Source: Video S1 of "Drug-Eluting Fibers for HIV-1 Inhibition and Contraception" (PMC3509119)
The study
The authors spin polymer fiber meshes that can carry drugs against viruses or sperm. They also test candidate non-hormonal compounds, including glycerol monolaurate (GML), on human sperm, with the detergent spermicide nonoxynol-9 for comparison.

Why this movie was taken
It is the no-drug control in a set of sperm videos. Human sperm were collected by letting them swim out of semen into medium. Then 10 µl of phosphate-buffered saline (PBS) was added to 10 µl of sperm on a slide, under a coverslip sealed with nail polish to prevent streaming. The clip is from after 5 min of imaging. It is a single grey panel with no fluorescent marker; the methods describe phase contrast for the slide assay. The caption gives 100x magnification, while the methods give 200x at 37°C. No clock or scale bar is visible in the two frames seen, and the frame interval is not stated. The paper does not identify the round ringed shapes.

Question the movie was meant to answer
What is the state of motility of the sperm in PBS alone at this time?

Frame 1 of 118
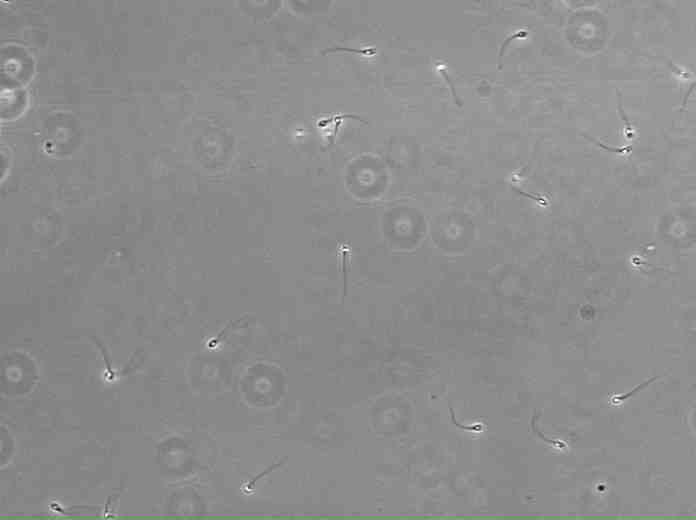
These are human sperm that swam out of semen, so the sample was already enriched for motile cells. Each compact head carries the paternal DNA. Behind it, the mitochondria-bearing midpiece leads into a flagellum whose dynein motors slide microtubule doublets past one another. From other work, ATP from glycolysis and mitochondrial respiration powers this sliding, and the resulting bends push the cell head-first. The beat also depends on an intact plasma membrane, which holds ions and ATP inside. That membrane is what the detergent nonoxynol-9 attacks, and GML, a surface-active lipid, may disturb it too. PBS should leave it alone, so this control asks whether dilution, confinement and several minutes of imaging impair swimming by themselves.

At this moment the sperm look structurally whole: most in-focus heads are sharp and refractile, with a single extended tail. Some flagella are gently bent and others nearly straight, as expected from cells caught at different beat phases, but immotile sperm can hold the same shapes. A few cells lie close together or overlap, and one head seems to bear two tails, probably two sperm or one tail blended between positions. The ringed discs are probably out-of-focus cells or particles. Motility cannot be judged until later frames show displacement or beating.

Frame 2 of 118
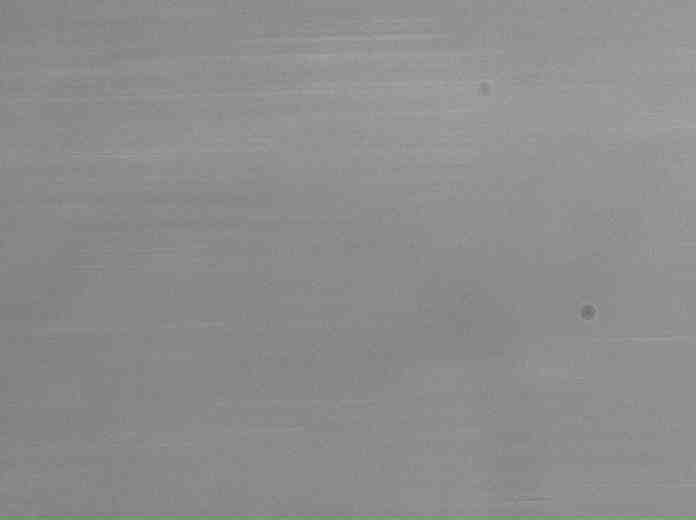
This interval says nothing about sperm motility, because the slide was most likely being moved to another field. All the sperm give way at once to faint, parallel streaks. Swimming cells could not produce this: each is driven by its own flagellum, and in frame 1 their heads pointed in many directions, so they would scatter on separate paths. Membrane rupture is no better an explanation, since it would leave heads and tails behind. Fluid streaming could also align the streaks, but the sealed coverslip makes a sweep of every cell unlikely.

Two small dark spots stay in place while everything else blurs, so they are probably dirt in the optics. The ringed discs vanish with the sperm, which supports their being out-of-focus objects in the sample. Sperm seen next may be different cells, so motility must be judged afresh once the view is steady, not by displacement from frame 1.

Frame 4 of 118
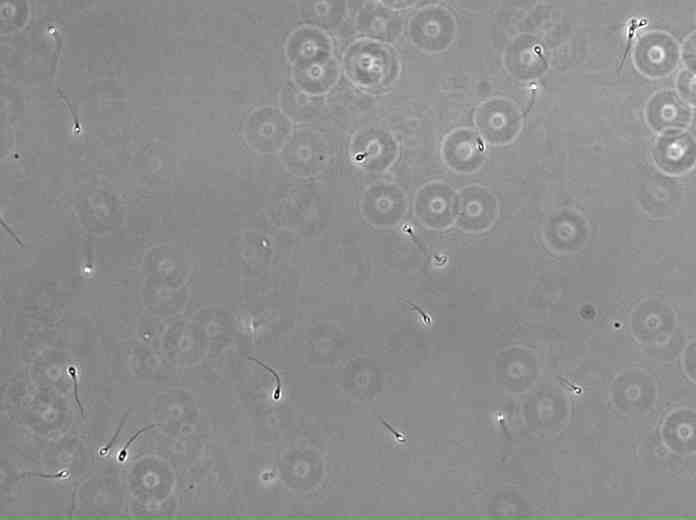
The sperm are in view again and structurally intact, but a single steady view cannot yet show whether they swim. All the streaks shortened together before sharp cells reappeared, which fits a slide being moved and then stopped, and this is probably a new field.

Most sperm have a compact head and one flagellum, with no sign of widespread lysis in PBS. Some heads look like dark ovals and others like bright points, probably because the flattened head is seen face-on or edge-on, or at a different depth. Several flagella fade partway along, probably where they leave focus. One cell near the centre is folded into a tight curl, which could be a coiled, damaged tail or a sperm pointing along the viewing axis.

The ringed discs are similar in size, as expected if many lie at one other depth, perhaps sperm or round cells near the opposite glass surface. These positions now serve as the baseline for motility.

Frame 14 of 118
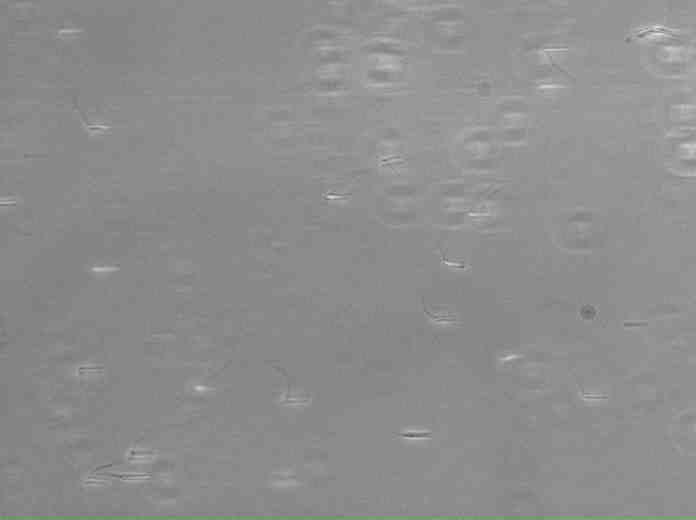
At least some sperm remain motile in PBS. While the view was steady, three near the centre swam head-first for roughly a cell length on separate headings, and one yawed from side to side as its flagellum trailed behind. At the lower left one sperm swam a cell length toward another that was advancing the other way, and a blurred one nearby covered about a cell length and a half, so swimming is spread across the field and depth. Such independent paths cannot be slide movement or flow, so dynein is evidently driving their beats, probably with ATP supply and membrane intact.

Motility is mixed, though. The curled cell from frame 4 straightened and bent again while its head barely moved, so its tail was beating, not permanently coiled as I had allowed; its head is probably stuck to the glass. The clump at the upper edge kept reshaping and released one swimmer, so its members were not all firmly bound. Other sperm kept the same position and tail curve, so they look immotile over this short stretch, whether from damage, low ATP or adhesion.

The ringed discs stayed put as sperm swam past, which argues against freely swimming cells. Now everything in the sample streaks in parallel, because the slide is moving again, so the current frame adds no motility evidence.

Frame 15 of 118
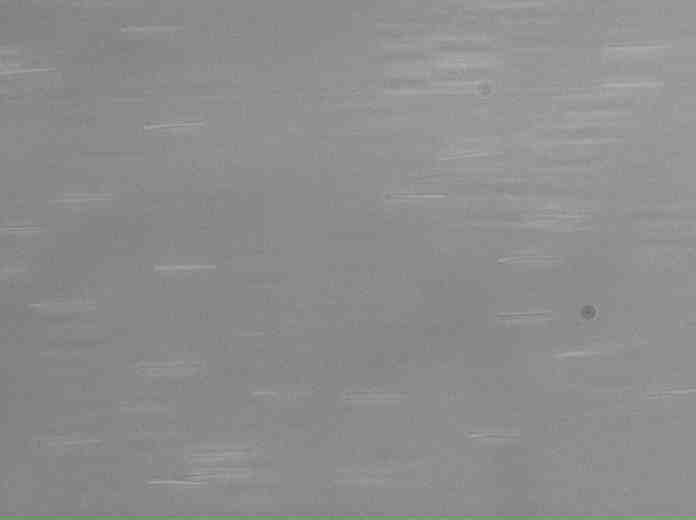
The sperm are being carried with the slide, so this interval neither adds to nor weakens the evidence that some swim in PBS. Neighbouring heads have all shifted by about the same distance in the same direction, keeping their arrangement, and their streaks are longer, so the slide is moving faster than in frame 14.

The ringed discs streak along with the sperm, although they probably lie at another depth. Flow under a coverslip would be slowest next to the glass and would leave stuck cells behind, so the uniform shift favours slide movement. A few streaks tilt or curve slightly, perhaps from a sperm's own swimming or beating, but head orientation and blur could do the same.

These are still mostly the cells already seen, but those at the leading edge are leaving view. The mixed motility seen earlier therefore describes only that field, and the next steady view will sample other sperm.

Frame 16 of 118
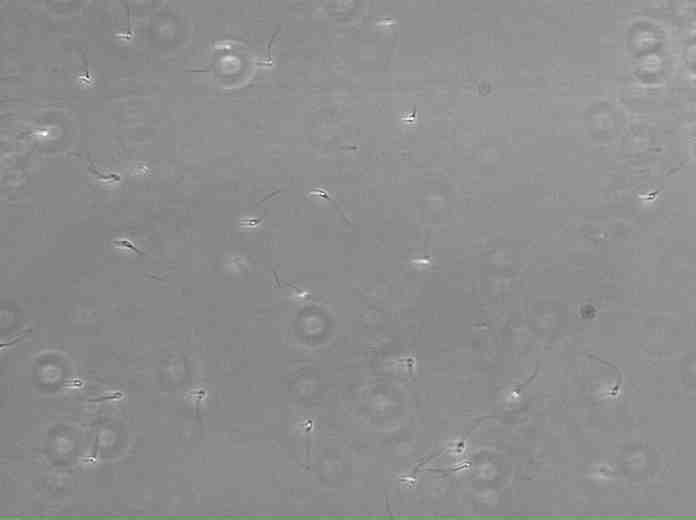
The slide has slowed or stopped, and the sperm now in view look structurally intact in PBS, though one still view cannot show which are swimming. They are probably mostly different cells from those at frame 4, so this is a new sample of the same population and a new baseline. Short parallel streaks still flank several heads, probably leftover motion blur rather than flagellar beating.

Most heads keep a single tail, and the tails point in many directions, giving no sign of alignment by flow. Some flagella curve strongly and one has a sharp bend near its far end; dynein-driven bending could produce these shapes, but so could a stiff or damaged tail. Three sperm lie with tails crossing near the lower edge, perhaps a chance overlap or adhesion.

One bright head with a faint tail sits inside a weak ring, which modestly supports some ringed discs being defocused sperm, although two overlapping objects would look similar.

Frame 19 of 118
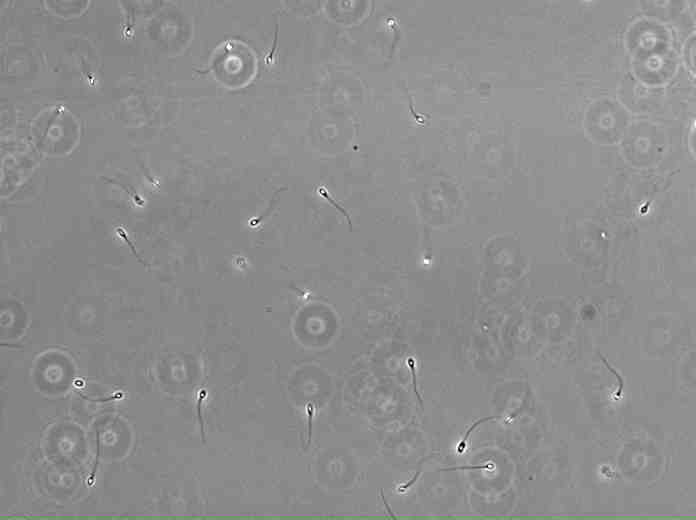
The new field also holds motile sperm in PBS, again mixed with cells that are not travelling. With the slide steady, several advance head-first on separate headings with tails trailing, including an adjacent pair heading the same way. Their heads progress by only a few head lengths at most, but flow cannot explain this, because other heads hold still among them.

Other heads stay put while their flagella bend and straighten, so dynein is still working; these heads are probably stuck to the glass. A few keep both position and tail curve, including one of the three crossing sperm, and may be immotile. Its two companions moved off in different directions, so that grouping was chance overlap rather than firm adhesion.

I was wrong to take the bright head inside a ring as support for the discs being defocused sperm: that sperm swam across and the ring stayed behind, so they are separate objects, probably at different depths.

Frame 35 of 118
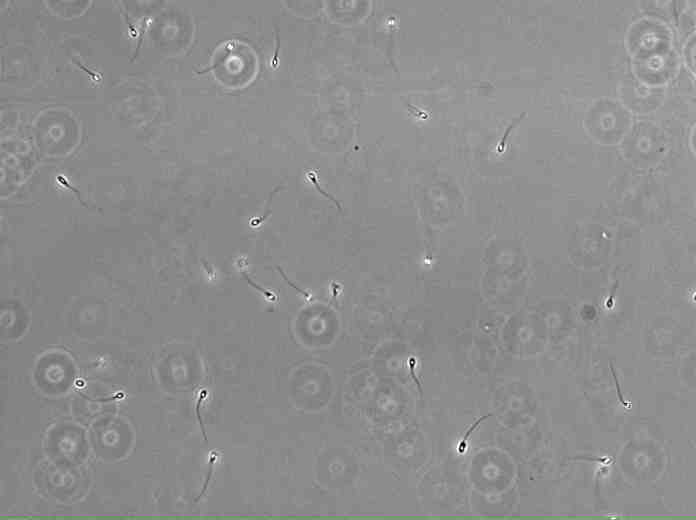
Several sperm keep making steady forward progress in PBS, so the short advances of frame 19 were part of sustained swimming. In the adjacent pair, the leading cell has covered about three cell lengths and drawn ahead of its companion. Another swam upward across a ringed disc, which stayed where it was, and others entered or left the view on unrelated headings. Travel over such distances needs repeated flagellar beats, so dynein must still be getting ATP. The speed differences probably reflect each cell's beat or its drag near the glass.

The other behaviours persist too. One sperm beside a disc holds its head in place while its tail swings out, as expected of a live cell stuck to the glass, and one near the centre only creeps forward. A few, such as the cell with its tail reaching toward a small bright oval, keep nearly the same position and curve, which strengthens the case that they are immotile. PBS and confinement therefore have not abolished swimming, though motility remains mixed.

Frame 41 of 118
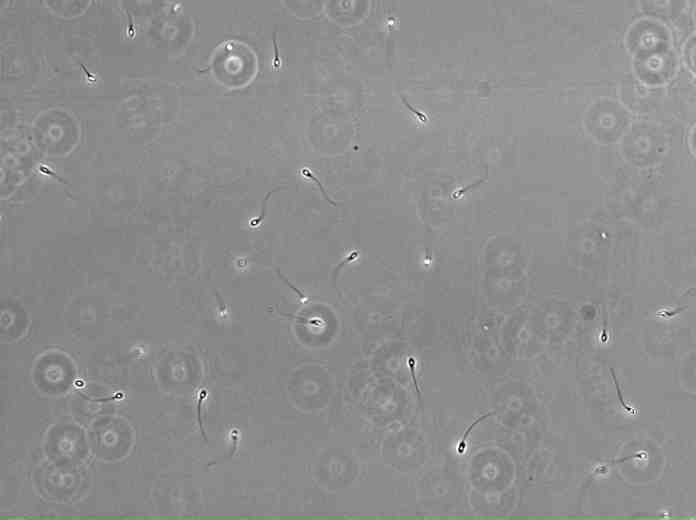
Sperm continue to swim independently in PBS, and some now change heading. One right of centre covers more than a cell length while its path swings toward a more level course, and another near the lower edge advances a shorter way as its body reorients; asymmetric beating or contact with the glass could turn them. The leading cell of the earlier pair swims across a ringed disc that stays put. Several moving heads alternate between flattened and narrow outlines, probably as the cells roll about their long axes. Two blurred sperm also travel on separate headings, so swimming is not confined to the focal plane.

Other cells spend their beats without travelling: two near the centre swing their tails while their heads stay nearly fixed, probably tethered to glass. The sperm reaching toward the bright oval still barely changes, as expected if immotile. Motility therefore remains mixed, with no visible decline over this short interval.

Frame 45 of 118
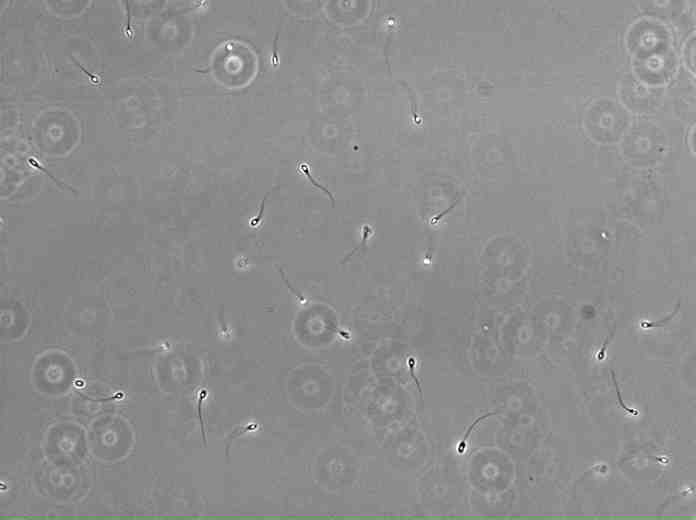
Some sperm keep swimming in PBS, but the gap between beating and travelling is plain. The leading cell of the earlier pair advances about half a cell length and clears the ringed disc. Its head switches between broad and narrow outlines on the way, which fits rolling about its long axis. The sperm above it, nearer the centre, advances about as far while its tail sweeps from side to side, and others at the right edge and lower left move on separate headings. The cell right of centre swings its head from side to side yet holds nearly the same diagonal course it had reached by frame 41, so the swings are yaw around a steady path, probably the head recoiling against each bend of the flagellum, and not new turns.

The two tethered sperm near the centre still reshape their tails with little net head movement, so their dynein remains active but adhesion probably prevents progress. The sperm reaching toward the bright oval and the curved one near the lower edge scarcely change, as expected if immotile. Motility shows no visible decline.

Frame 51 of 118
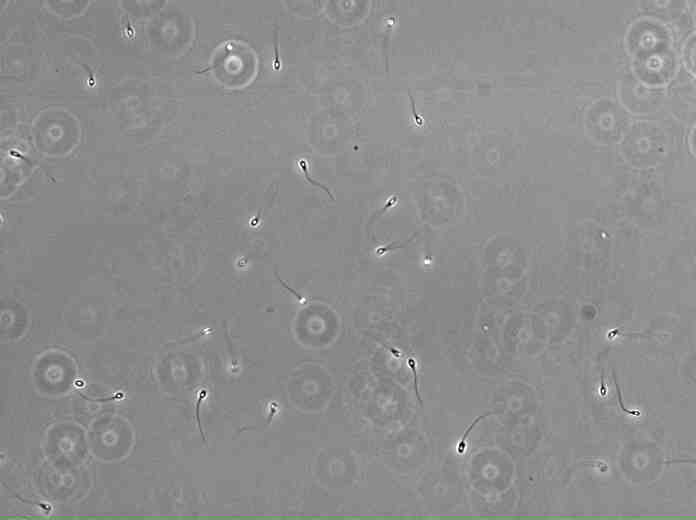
Motile sperm keep progressing in PBS, with no visible loss of drive. The leading cell of the earlier pair swims on almost a full cell length, until its head lies beside that of a sperm that stays in place; whether they touch cannot be told. Two others near the centre pass on opposing courses, one climbing away by more than half a cell length while the other crosses below it by about one. Flow could not carry neighbours in opposite directions, so each is powered by its own flagellum. A blurred sperm at lower left sharpens as it advances, probably changing depth.

Tethered cells are still beating: one at upper left and another above centre swing their tails through clearly different curves while their heads hardly shift. Much of that dynein work is therefore probably lost to adhesion rather than cell failure. The sperm reaching toward the bright oval and the curved one near the lower edge still hold the same shape, which strengthens the case that they are immotile.

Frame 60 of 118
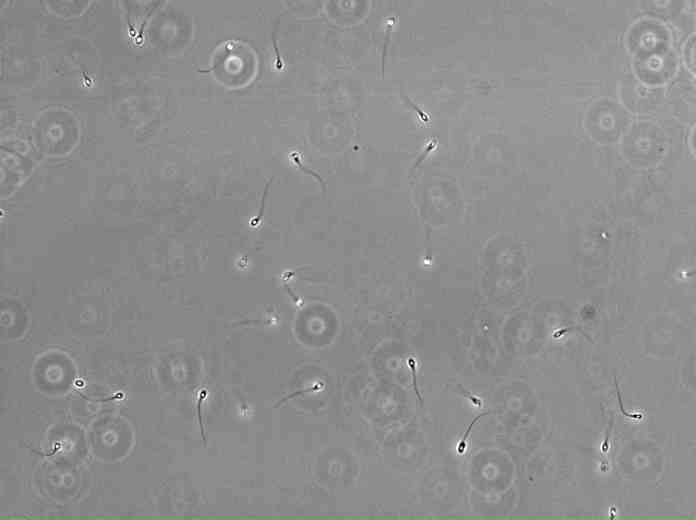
Sperm in PBS keep swimming at a fairly steady pace, and a close encounter does not trap them. The leading cell of the earlier pair crosses the head of the stationary sperm it had reached and continues nearly two cell lengths, so any contact was brief or they lay at slightly different depths. The stationary cell keeps its head in place, but small bends keep shifting along its tail, so it is beating weakly and is probably held at the head, not dead.

The two sperm on opposing courses have separated: one climbs more than a cell length, while the other travels nearly two and reaches the tail of a tethered sperm that is still beating. Others advance near the lower centre and right side, and one enters at the left edge, its tail bending unusually deeply, each on its own heading, so dynein-driven propulsion is sustained across the field.

The sperm reaching toward the bright oval is unchanged, and the curved one near the lower edge shows no beat. Motility is still mixed, with no visible decline.

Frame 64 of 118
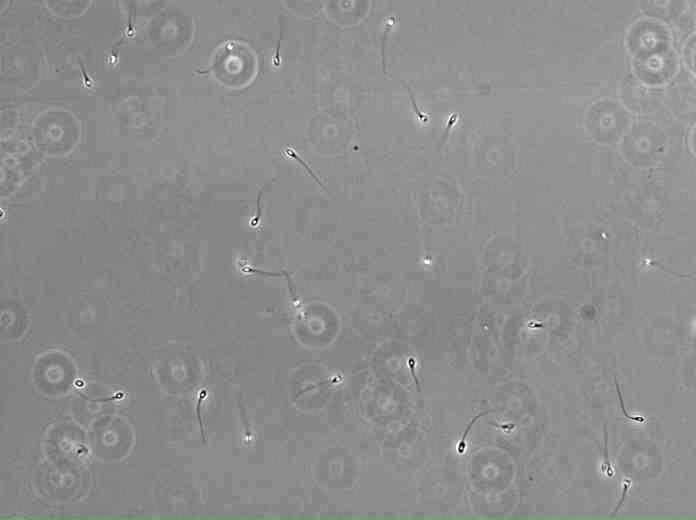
Sperm in PBS keep swimming, and near contact with neighbours does not halt them. The cell that had reached the beating, tethered sperm near the centre draws away by most of a cell length. The tethered cell's tail swings through new curves while its head stays put, so it gives no sign of dragging the swimmer along.

Lower down, another swimmer crosses the tail tip of the curved, probably immotile sperm, whose shape and position hardly change. Either they lie at slightly different depths, or adhesion holds the curved cell firmly. At the upper left, two sperm with touching or overlapping heads separate as one swims off, so they were not firmly agglutinated.

A blurred sperm advances toward a ringed disc and fades, probably leaving the focal plane. Others move on unrelated headings, including one from the right edge, which points to continued dynein drive. Motility remains mixed, with no visible decline.

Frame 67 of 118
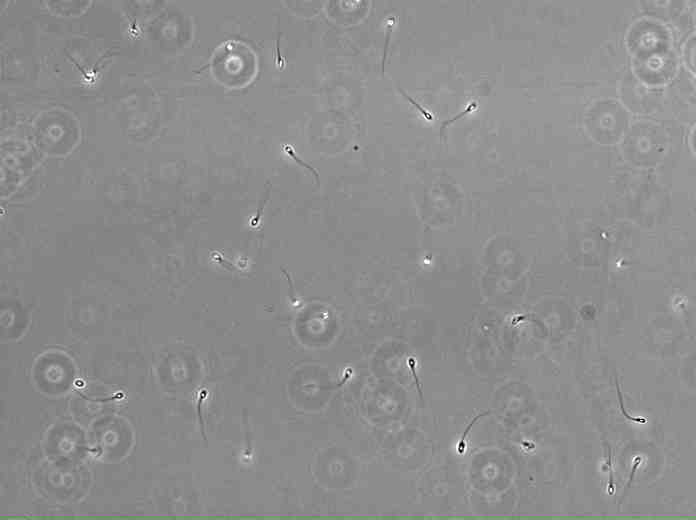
Sperm in PBS keep swimming under their own power, and one now reaches a cell that is beating in place. At the upper left, the swimmer that had just left one neighbour advances until its head overlaps a second, leaving their tails spread in a V. The second cell's head had barely shifted while its tail changed shape, so it is probably tethered. The overlap could be a chance crossing or the start of adhesion; only later separation would tell.

Near the lower right corner, two neighbouring sperm travel in opposite directions, each by under half a cell length, which again rules out drift. The swimmer beside the curved, probably immotile cell pulls clear of its tail without changing its shape or position. The one leaving the tethered cell near the centre also gains about half a cell length.

Other sperm, including one above centre, bend their tails with heads nearly fixed, so dynein activity still exceeds net travel. Motility remains mixed, without visible decline.

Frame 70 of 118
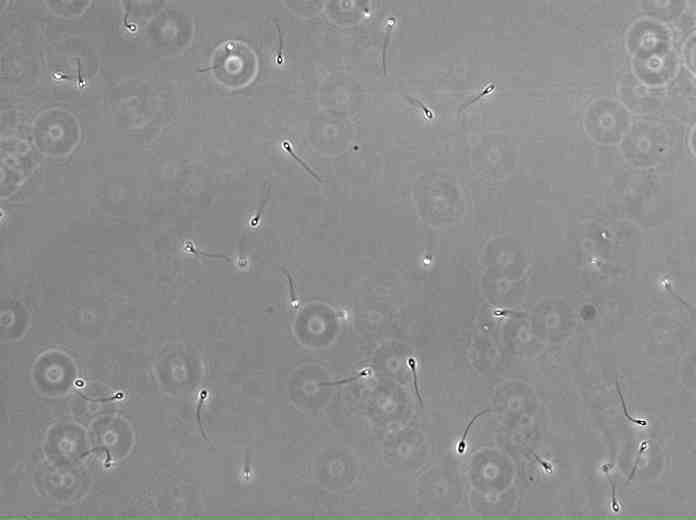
Sperm in PBS separate after close contact, so the encounter at the upper left was a passing one rather than the start of firm adhesion. The swimmer clears the probably tethered cell's head and emerges on its far side, while that cell stays nearly in place and its tail swings upright from the earlier V. The swimmer's thrust therefore overcame any brief sticking.

Elsewhere, swimmers gain up to roughly half a cell length on separate headings. One near the centre leaves a stationary bright body behind, and the opposing pair at the lower right keeps moving apart. A blurred sperm near the right edge also advances as its tail comes into view, probably as its depth or tilt changes.

The tethered sperm above centre straightens its curved tail without travelling, as dynein activity on a held cell would produce. The curved cell near the lower edge and the one reaching toward the bright oval remain unchanged. Motility is still mixed, without visible decline.

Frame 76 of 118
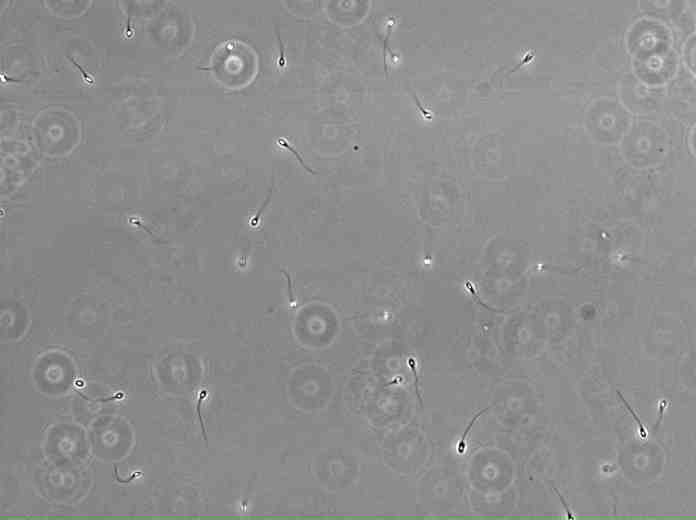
Sperm in PBS are still swimming strongly, many gaining about a cell length on unrelated headings. The swimmer that had passed the tethered cell at the upper left runs on to the field edge, while that cell only swings its tail, so their separation was complete. Two blurred sperm near the right edge also advance together, so propulsion persists outside the focal plane. A swimmer below them repeatedly appears shortened and then extended, probably as its tail beats or its body rolls out of focus.

At the lower right, one swimmer climbs past a sperm bent sharply behind its head. The bent cell straightens as the swimmer goes by, with little net travel; its own dynein-driven bending is the likelier cause, though a push from its neighbour cannot be excluded. Another swimmer, at the top, crosses a stationary cell's tail without stopping.

The curved cell near the lower edge and the one reaching toward the bright oval remain unchanged. Motility stays mixed, without visible decline.

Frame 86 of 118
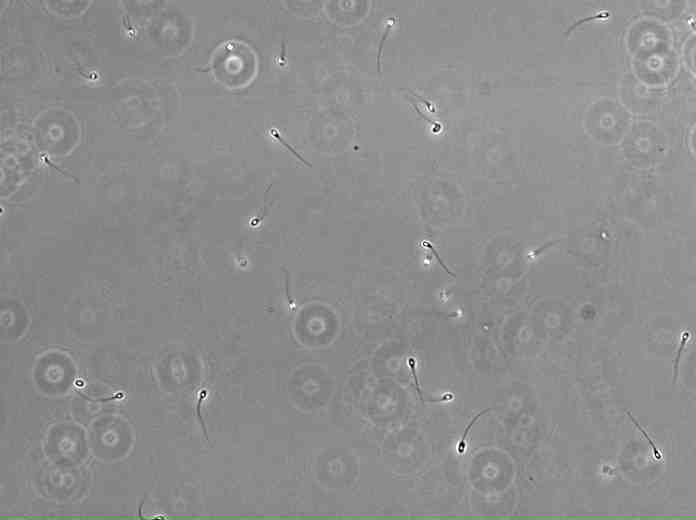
Sperm in PBS are still swimming well, and several gain one to two cell lengths. One left of centre runs to the cluster of ringed discs at the left edge. Right of centre, a swimmer passes the bright, slightly defocused head of a stationary sperm whose faint tail still swings, and lower down another crosses the tail of a head-fixed sperm without displacing its head. The two blurred swimmers still travel toward centre while a third comes the other way, so active propulsion also continues at other depths.

The sperm at lower right that had been bent sharply behind its head is now straight and advances about half a cell length, several times faster than while bent. A flagellum held in a bend makes poor thrust, so losing the bend probably restored its drive, although release from the glass would look the same. At lower left, another throws its tail into deep hooks yet gains only about a cell length. From other work, large asymmetric bends mark hyperactivation, which calcium entry through CatSper can trigger (PMC8147001), but that is only a guess here.

At the top, the swimmer overlaps a second sperm, so which head is which is unclear. Several tethered cells still beat; the sperm reaching toward the bright oval is unchanged and the curved one near the lower edge still shows no beat.

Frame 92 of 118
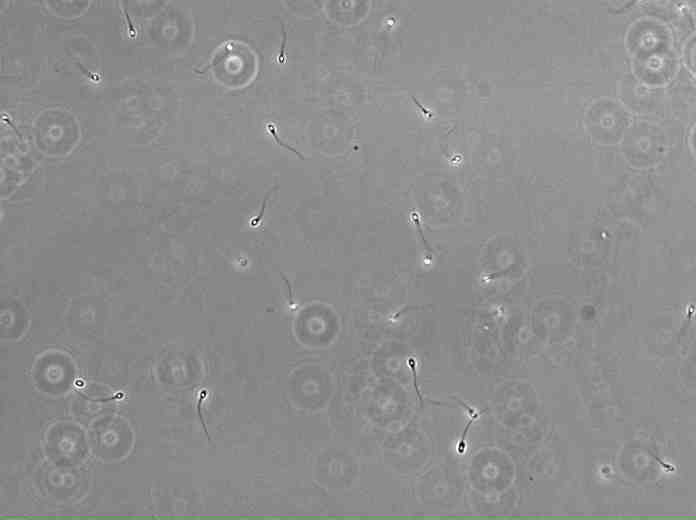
Sperm in PBS still swim on unrelated headings, and one more close encounter ends in separation. In the overlapping pair at the top, one cell's head stays nearly in place while its tail swings, and the other draws away by most of a cell length. That settles which was the swimmer, and they were not firmly agglutinated. The swimmer then blurs as its tail fades, probably as it leaves the focal plane.

Right of centre, two blurred swimmers pass on opposite courses, so each is driven by its own dynein rather than by flow. Another climbs past the stationary bright-headed sperm, one at the left edge gains about a cell length across the ringed discs, and several leave the field. A slower one crosses the tail tip of the curved sperm near the lower edge without clearly moving it, which fits that cell being immotile and stuck.

Tethered cells near the upper left still beat in place. Motility remains mixed, without visible decline.

